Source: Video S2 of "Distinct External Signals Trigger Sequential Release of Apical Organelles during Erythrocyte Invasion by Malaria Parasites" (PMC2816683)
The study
The authors film living parasites, and use flow cytometry and antibody staining of isolated merozoites (the free form that invades red blood cells), to ask whether calcium inside the parasite and outside signals control the release of proteins from organelles at the merozoite's apical end.

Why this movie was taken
It is part of the basic description of calcium in untreated parasites (3D7 strain). Late-stage schizonts (infected red cells in which merozoites have formed) were loaded with Fluo-4AM, a dye whose green fluorescence is brighter when free calcium is higher, then mixed with uninfected red cells that were not dye-loaded, in culture medium in a temperature-controlled chamber. Confocal microscopy, 63x lens, 488 nm excitation at low power, images acquired every 2 s. Single panel, fluorescence only; the matching transmitted-light (DIC) images are in a separate video, so unlabelled red cells may not be visible here. No clock or scale bar is visible in the frames checked.

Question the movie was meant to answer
Does the calcium signal in the parasites change over the recording, and if so when and where?

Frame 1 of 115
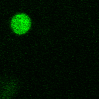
The main actor is a late schizont, a red cell whose parasite has divided into perhaps 16 to 32 merozoites, packed inside a parasitophorous vacuole within the spent host cell. Each merozoite carries micronemes and rhoptries at its apical end, which hold the adhesins and other proteins needed to grip and enter a new red cell. In normal development, proteases and kinases, including the cGMP-dependent PKG and calcium-dependent CDPKs, prepare egress; the vacuole and host membranes then rupture and the merozoites scatter. In related parasites such as *Toxoplasma*, a rise in cytosolic calcium triggers microneme secretion. Fluo-4 asks whether free calcium changes here, and whether it does so before, during or after release.

At the start, the schizont is intact and rounded, with dye signal filling it to a smooth, sharp edge. Individual merozoites cannot be resolved, and the fine mottling is largely detector noise, so no calcium hot spot can be assigned. The signal marks the baseline, but because Fluo-4 is not ratiometric, brightness also reflects dye loading and cannot give an absolute calcium level. A fainter, blurred body near the field's edge is probably another loaded cell out of focus. Uninfected red cells, being unlabelled, are not visible.

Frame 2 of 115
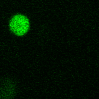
The schizont is still holding its merozoites inside intact membranes, and its calcium signal stays at baseline over this single frame step (about 2 s if every acquired image is shown). Fluo-4 brightness, cell size and the smooth, rounded outline are all essentially unchanged, so there is no sign of a calcium rise, swelling or rupture. The fine mottling has rearranged completely rather than persisting at fixed sites, which supports the earlier reading that it is mostly noise and not calcium in individual merozoites.

The whole cell has shifted slightly without changing shape, probably because it is loosely settled or the stage drifted, so this is not evidence of parasite activity. One interval this short cannot exclude a slow rise, but it does show how much the signal flickers at rest, and a real calcium response would have to exceed that.

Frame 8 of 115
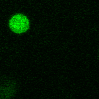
The schizont remains intact and quiet for about another 12 s, with its merozoites still enclosed and no calcium transient detectable. Fluo-4 brightness stays within the resting flicker across the whole cell, and no persistent bright patch or travelling front appears. The out-of-focus neighbour, probably also dye-loaded, shows no clear change either.

The cell shifts back and forth and becomes about a tenth shorter and slightly wider, with little change in area. In the matching DIC images it touches an uninfected red cell and rolls by roughly 65°, carrying its dark haemozoin from the top of the cell round to one side. The new outline is therefore probably the same slightly oval cell seen after turning, and not contraction or swelling before egress. The sharp edge and retained dye indicate that the membranes holding the dye have not grossly failed. They do not show whether the proteases and kinases that prepare egress are already active, since those steps can proceed without a change in bulk Fluo-4 signal. A small or very local calcium rise could also be hidden in this noise.

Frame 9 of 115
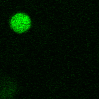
The schizont stays intact and at resting calcium through this further step of about 2 s, with its merozoites still enclosed. Mean Fluo-4 brightness is the same within the flicker already seen. The slightly stronger signal on one side of the cell is made of the same fine grain that reshuffles in every image, so it is not evidence of a local calcium release. The blurred neighbour is also unchanged.

The cell has shifted a small fraction of its width and regained only part of the height it lost as it rolled. In the matching DIC images the haemozoin stays at the side and the cell still rests against the uninfected red cell, so the rolling has paused and the outline gives no sign of contraction or swelling before egress. The dye is still held behind a smooth edge, with no sign of leakage or of merozoites separating. Any egress signalling already under way is therefore not producing a detectable cell-wide calcium rise at this point.

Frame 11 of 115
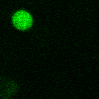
The schizont stays intact and at resting calcium for about another 4 s, with no sign that egress has begun. Fluo-4 brightness across the cell remains within the flicker of earlier images, and the brighter grains again rearrange from one image to the next, so no calcium release can be placed in any merozoite or region. The rounded outline keeps its size, and the dye stays inside it.

The whole cell moves in the same direction over both steps, by roughly 15% of its width in total, mostly in the second. A shift without deformation suggests passive movement of a loosely settled cell, by medium flow, stage drift or a nudge from an unlabelled red cell. The neighbour is too blurred to tell whether it moved too, which would favour drift. Merozoites pushing from within is a less likely cause, because the outline shows no bulging.

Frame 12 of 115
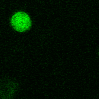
The schizont is still intact and shows no calcium rise over this step of about 2 s. If anything, Fluo-4 looks slightly dimmer and more even across the cell. A single small dip like this could come from detector noise or a slight focus change, so it cannot be read as a fall in calcium or loss of dye.

The whole cell moves by about a tenth of its width, this time back toward where it came from, and keeps its size. A reversal fits a loosely settled cell being jostled better than a steady push or drift. Its edge is a little uneven on one side, with a shallow indentation next to a dimmer bulge. In the matching DIC images an uninfected red cell presses against the schizont near that side, so contact is a likely cause, though scan distortion or merozoites shifting inside could also produce it. The dye remains confined and no merozoites have separated, so egress has not visibly started.

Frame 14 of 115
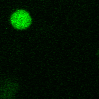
The schizont remains intact and at resting calcium for about another 4 s, with its merozoites still enclosed and no sign that egress has begun. Fluo-4 is back to its earlier graininess and brightness, so the previous slight dimming was flicker and not a fall in calcium or a loss of dye. The bright grains again reshuffle between images, giving no site of calcium release.

The indentation and dim bulge have not persisted: the outline is evenly rounded again, which argues against merozoites pushing on the membrane and favours scan distortion or a passing contact. The cell has turned round again and moves by about a tenth of its width along its earlier path, without swelling. In the matching DIC images the fixed debris around it stays in place, so the stage is not drifting. The schizont is instead shifting beside the red cell it touches, probably moved by medium flow or by that contact.

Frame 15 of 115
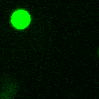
The schizont undergoes an abrupt, cell-wide calcium rise between these two images, within about 2 s, while its merozoites are still enclosed. Fluo-4 jumps from grainy resting signal to saturation from edge to edge, far beyond the flicker seen so far. The blurred neighbour does not brighten clearly, so a change in laser power or detector gain is unlikely. The cell keeps a smooth outline and looks slightly rounder, so calcium rises before any visible rupture. A very faint haze appears in the medium around it; this could be glare from the much brighter cell or the first dye leaking out.

The source is not resolved. Calcium may come from parasite stores such as the endoplasmic reticulum, possibly downstream of PKG, or flood in from the medium through a leaky host membrane. In another study of Fluo-4-loaded schizonts, a similar flash came about 1 to 11 s before egress and was absent in calcium-free medium, and was attributed to entry through pores in the red cell membrane (PMC3564835). The edge-to-edge filling here fits that. Because the resting signal already used most of the display range and the flash saturated it, the peak, starting point and division between merozoites, vacuole and host cytosol cannot be read. Such a rise could activate CDPKs and microneme secretion, but this movie does not report either.

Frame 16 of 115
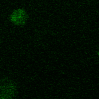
The schizont's calcium signal collapses within about 2 s, not back to rest but far below it: the remaining Fluo-4 is only about a fifth of the resting total. The high-signal state appears in only one image. Calcium pumps such as the parasite's SERCA could return calcium to stores, but pumping should bring the signal back toward rest and is hard to reconcile with losing most of it. Loss of dye from the host cytosol and vacuole through failing membranes is therefore the likelier main cause, leaving the dye held inside merozoites and residual parasite material.

The signal now occupies a smaller, ragged-edged area. In the matching DIC images the merozoites stand out sharply for the first time, packed around the haemozoin, as expected if haemoglobin and other contents that had matched their optical density have also escaped. They remain clustered, so the membranes have probably become leaky, or opened, before the brood scatters. Part of the shrinkage comes from losing the saturated rim, and a focus change could soften the edge.

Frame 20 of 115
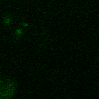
The schizont breaks open and its merozoites scatter, completing visible egress within about 10 s of the cell-wide rise. The dim, ragged cluster persists, a cleft opens in it, a small group separates about 8 s after the rise, and finally only three dim foci remain, spread beyond the original cell. In the matching DIC images the first merozoite emerges slightly earlier, about 6 s after the rise, and then the whole brood flies apart toward the nearby red cells. This order places the calcium rise, and then the signal collapse, before dispersal. The cluster never regains its resting brightness, which favours lasting dye loss over calcium removal.

In other studies, proteases weaken the host cytoskeleton, and swelling and curling of the opened red cell membrane propel merozoites outward; something similar is probably happening here, but the membranes are unlabelled. Three foci are far fewer than the merozoites visible in DIC, many of them blurred above or below the focal plane or too dim. One focus overlies the haemozoin-bearing remains of the schizont, not a merozoite. No released focus shows a clear calcium rise. The blurred neighbour does not break up.

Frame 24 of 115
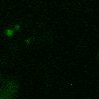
The released merozoites have passed from the rapid scatter of egress into slower, local movement, and a few still hold Fluo-4 behind intact membranes about 8 s later. The larger, brighter focus matches a compact dark body in the DIC images: the residual body, with the haemozoin crystals left from digested haemoglobin. A smaller focus touches it, then separates and shifts around it, and this is a single merozoite. A third, dimmer focus comes into view further off, close to the edge of a red cell.

The residual body's gain in signal by the next image is not a calcium rise, because the haemozoin is blurred in DIC at first and sharp once the signal is strong, so the body has moved into focus. Its steady level afterwards shows no repeat of the pre-egress surge. DIC also shows several merozoites already lying against two neighbouring red cells, most with little or no signal here. The shifting fits Brownian motion and flow, and these contacts are not yet shown to be firm attachment or invasion.

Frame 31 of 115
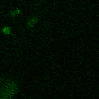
The released parasites now behave in two ways over about 14 s: the residual body wanders within about half its width while smaller, dimmer merozoites move around it. The merozoite beside it moves away within one image, so their contact was not a firm attachment. The third focus fades within two images, and other faint ones appear further off, two of them elongated at the end. In the matching DIC images these elongated signals are merozoites lying side by side, one pair free and one group at the edge of a red cell. Their fading and reappearance follow movement through the focal plane and do not report calcium changes.

The residual body keeps a steady Fluo-4 signal apart from flicker, with no second surge. DIC shows no red cell touching it, so its limited movement fits a heavy body resting on or near the coverslip. Several merozoites do touch neighbouring red cells and shift along their edges, as in the early search for a firm grip, but none is seen to enter. The blurred neighbour remains unbroken and shows no calcium rise.

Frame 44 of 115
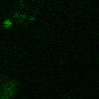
The released merozoites stay in a loose group over about 26 s, with no second calcium surge. The elongated faint shapes separate into several small foci that regroup from image to image, and the matching DIC images show why: the merozoites form a chain along the edge of one red cell, and several end up near the junction with a second cell above it. Contact with these red cells is therefore a likely reason that some remain together instead of diffusing apart. One merozoite-sized body lies within the outline of the upper red cell late in the interval, but it could be above or below that cell, so invasion is not established.

The residual body drifts slowly outward, then shifts back by nearly its own width within the last 4 s or so. DIC shows a merozoite joining it midway and staying beside it, although its fluorescence is seen only intermittently, so that contact lasts. The blurred neighbour stays put. The body's slightly stronger final signal could be refocusing. Fluo-4 can be carried into the digestive vacuole in some strains, as a dye effect separate from calcium (PMC4196660), so brightness of a body holding haemozoin need not report merozoite calcium.

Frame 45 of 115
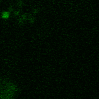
The residual body keeps moving, shifting by about its own width in roughly 2 s, while its calcium signal shows no new surge. Fluo-4 in it stays at a similar level. The body looks more compact and flat-edged, but one image cannot separate a real shape change from movement during the scan or refocusing.

The fainter merozoites barely move, and the blurred neighbour stays in place, so neither a uniform current nor stage drift can explain the jump. In the matching DIC images no red cell touches the residual body at this moment, but a merozoite lies against it after the move as before. A local eddy in the medium or a tug from that merozoite could move it, and the movie cannot tell these apart. The other merozoites remain by the junction between two red cells. Their small changes fit movement through focus and noise, and no invasion is identifiable in this step.

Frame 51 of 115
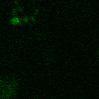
The residual body moves back toward the loose merozoite group over about 12 s, still without a second calcium surge. It advances unevenly, in several jumps separated by near-pauses, and ends a little more than its own width away. Its Fluo-4 signal dips slightly partway and recovers, within the flicker expected from refocusing. Its flat-edged look has not lasted, so that was not a stable shape change.

The faint foci keep roughly the same arrangement, and the blurred neighbour stays in place, so uniform flow or stage drift cannot explain the body's path. In the matching DIC images another red cell comes down over this region during the same seconds, and fluid displaced by it is a plausible push. Merozoites beside the residual body now bridge the space to the junction of two red cells, where the other foci lie. Those red cells explain the stable spacing better than remnants of the host membrane. The bridge brings parasites and red cells into contact, but no entry can be identified.

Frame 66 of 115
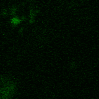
The main event is a merozoite settling onto a red cell. Away from the cluster, a dim focus appears about 6 s into the interval, and the matching DIC images show a single merozoite reaching the rim of an uninfected red cell and staying there for over 20 s. By the end that red cell is tipping and bending, as red cells do during invasion in other work (PMC7644091). The merozoite's Fluo-4 does not surge at contact. It falls by roughly half above background about 12 s after arrival and then holds, which could reflect defocus, dye loss, bleaching or falling calcium. Entry is not yet visible.

A second scattered merozoite wanders, then fades as it reaches another red cell. Nearer the rupture site, a deformed red cell settles onto the cluster, so merozoites and residual body jostle against it and the two red cells beside them. The residual body shifts back and forth but ends near where it began, and seems to merge with a neighbouring merozoite before separating within about 4 s. Its signal shows no surge. The blurred neighbour remains unbroken.

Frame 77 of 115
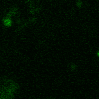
The attached merozoite is probably entering its red cell. In the matching DIC images that cell folds, turns on edge and flattens out again over about 22 s, and the merozoite passes from outside its rim to a spot within the outline. Attachment, strong deformation and internalisation follow in this order during invasion in other work (PMC7644091), but one focal plane cannot prove that the membrane has closed behind it. Its Fluo-4 stays dim and almost in place, and is only slightly clearer at the end, so no calcium surge accompanies entry at this sensitivity. The slight recovery makes defocus a likelier cause of its earlier fading than complete dye loss.

The second scattered merozoite sits on another red cell, which does not deform. The residual body becomes rounder and moves about its own width, mostly in the last 4 s or so. Its signal is about a fifth stronger than before, as DIC shows its haemozoin emerging from the clutter into sharp focus, so this is probably not a calcium rise. Its dim centre in some images is probably that haemozoin. A brighter object enters at the side within the last 4 s, but it is cut off, so its brightness cannot be read as a calcium rise. The blurred neighbour remains unbroken.

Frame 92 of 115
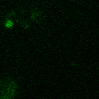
The merozoite that probably invaded now stays within its red cell's outline for about 30 s. In the matching DIC images the cell has flattened back to a nearly round shape, with the parasite beside a small notch in the rim, as in the quiet pause after entry described in other work. Its Fluo-4 fades until barely above background, with no surge. Dye dilution or loss, bleaching, defocus and falling calcium could each contribute, so the fading cannot be read as calcium alone.

The residual body makes an early excursion of about half its width, then stays within a fraction of its width for the last 20 s or so, and its Fluo-4 stays within flicker. DIC shows it at the margin of the deformed, spiky red cell that settled on the cluster, with a merozoite beside it. The fainter merozoites lie around that cell and where it meets its neighbours, so red cell contact is a good explanation for their loose association. The second scattered merozoite moves about on its red cell and passes out of view; that cell keeps a smooth outline, so no invasion is evident there. The object at the side also leaves, and neither loss reports a calcium change. The blurred neighbour remains unbroken.

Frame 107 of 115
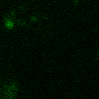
The red cell that the merozoite probably entered now shrivels. In the matching DIC images its rim begins to spike about 14 to 16 s into this interval, and by the end it is covered in spicules. Such echinocytosis usually follows invasion, though it can also follow a failed attempt (PMC7644091). The parasite's Fluo-4 remains faint, flickers and becomes undetectable as the cell crumples, so movement out of focus is one likely cause. No calcium surge precedes or accompanies the change.

The residual body stays fixed, but midway its edge softens, a faint haze appears beside it and its Fluo-4 signal dims slightly. DIC shows a merozoite lying against it, so overlap and slight defocus are the likeliest causes; slow dye loss or a small calcium fall cannot be excluded. The faint foci at times form a broken loop with the body around a dark area, and DIC shows that this dark area is the unlabelled, spiky red cell with merozoites around its margin. A merozoite-sized body lies in the middle of that cell, and the red cell next to it is developing a spiky edge, so other invasion attempts are possible. The second scattered merozoite lingers on its smooth red cell, and the blurred neighbour remains unbroken.

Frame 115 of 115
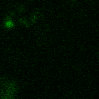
The released parasites end the recording still settled and at low calcium, with no second surge over the last 16 s or so. The residual body hardly moves, and its Fluo-4 signal returns to a compact, slightly brighter spot, so the earlier dimming was more likely defocus or overlap than lasting dye loss. The outer focus spreads into a faint streak that briefly links with the inner foci, then breaks up again, as merozoites shift at the margin of the spiky red cell and its neighbour. In the matching DIC images the distant red cell stays crenated, but its probable parasite is no longer detectable by Fluo-4. A weak object at the far edge comes and goes, and the blurred neighbour remains unbroken.

Across the movie, the only clear calcium signal is the schizont's brief, cell-wide rise, about 6 to 10 s before its merozoites visibly scatter. That timing fits a role in egress or microneme secretion, but it equally fits calcium entering through an already failing host membrane. No surge was seen when a merozoite met and probably entered a red cell, although small rises in dim or out-of-focus merozoites could have been missed.

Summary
A late *P. falciparum* schizont holds its merozoites behind the vacuole and red cell membranes until egress. In other work, PKG, CDPKs and proteases prepare that release. Assuming every 2 s image is shown, Fluo-4 stayed within resting flicker from 0 to about 26 s (frames 1–14), while the schizont rolled against a red cell and kept its rounded outline. At about 28 s (frame 15), calcium-dependent signal rose to saturation throughout the still-enclosed cell. By about 30 s (frame 16) it had collapsed to about a fifth of the resting total, well below baseline, probably mainly through dye escape. The matching DIC images show the merozoites suddenly distinct at that moment, the first one emerging at about 34 s (frame 18) and the brood scattered by about 38 s (frame 20).

The brightest remaining body is the haemozoin-bearing residual body. Fainter foci are merozoites, many of them touching red cells that only DIC reveals. One distant merozoite reached a red cell at about 106 s (frame 54). That cell deformed from about 128 s (frame 65), held the parasite within its outline by about 152 s (frame 77) and became spiky from about 198 s (frame 100), so invasion is probable. None that could be followed showed another surge. The out-of-focus neighbour, probably another loaded cell, neither flashed nor broke up.

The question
Yes, the signal changes, but the movie answers the question only partly. The timing is clear: baseline in frames 1–14, a cell-wide rise in frame 15, collapse below baseline in frame 16, and dispersal between frames 18 and 20. The rise therefore preceded visible release by about 6 to 10 s. Its location is clear only at whole-schizont level; saturation and the 2 s interval hide its origin, peak and division between merozoites and host compartments. Dye loss probably cut short its apparent duration. Frames 20–115 show no second surge, including at the red cell contact and probable entry of one merozoite, whose signal faded instead. Small rises in dim or defocused merozoites could be missed. One event cannot establish that calcium causes egress or microneme secretion.

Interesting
1. The flash reached the cell's edge in one step. Calcium may have entered the host cytosol through a leaky membrane, rather than rising only in merozoites. Another study saw such Fluo-4 flashes seconds before egress, and not in calcium-free medium (PMC3564835). Confidence is moderate, because saturation and blur could spread the signal here. Parasites expressing a cytosolic calcium sensor, imaged faster at lower gain with and without external calcium, would separate these sources.

2. The collapse went far below rest before scatter, just as the merozoites became distinct in DIC. Membranes probably became permeable to dye and haemoglobin seconds before the brood escaped. Confidence is fairly high for dye loss, but how much calcium also fell is unknown. Co-loading a calcium-insensitive dye, with labelled vacuole and host membranes, would distinguish the two.

3. One merozoite probably invaded while its Fluo-4 faded without a surge. A brief or apical calcium rise could still have been missed, since its signal was barely twice background. The red cell deformation and spiking are clear, but completed entry is not proven. A brighter sensor in the merozoite, a red cell membrane label and imaging in depth would show whether calcium changes at contact and whether the parasite is fully inside.

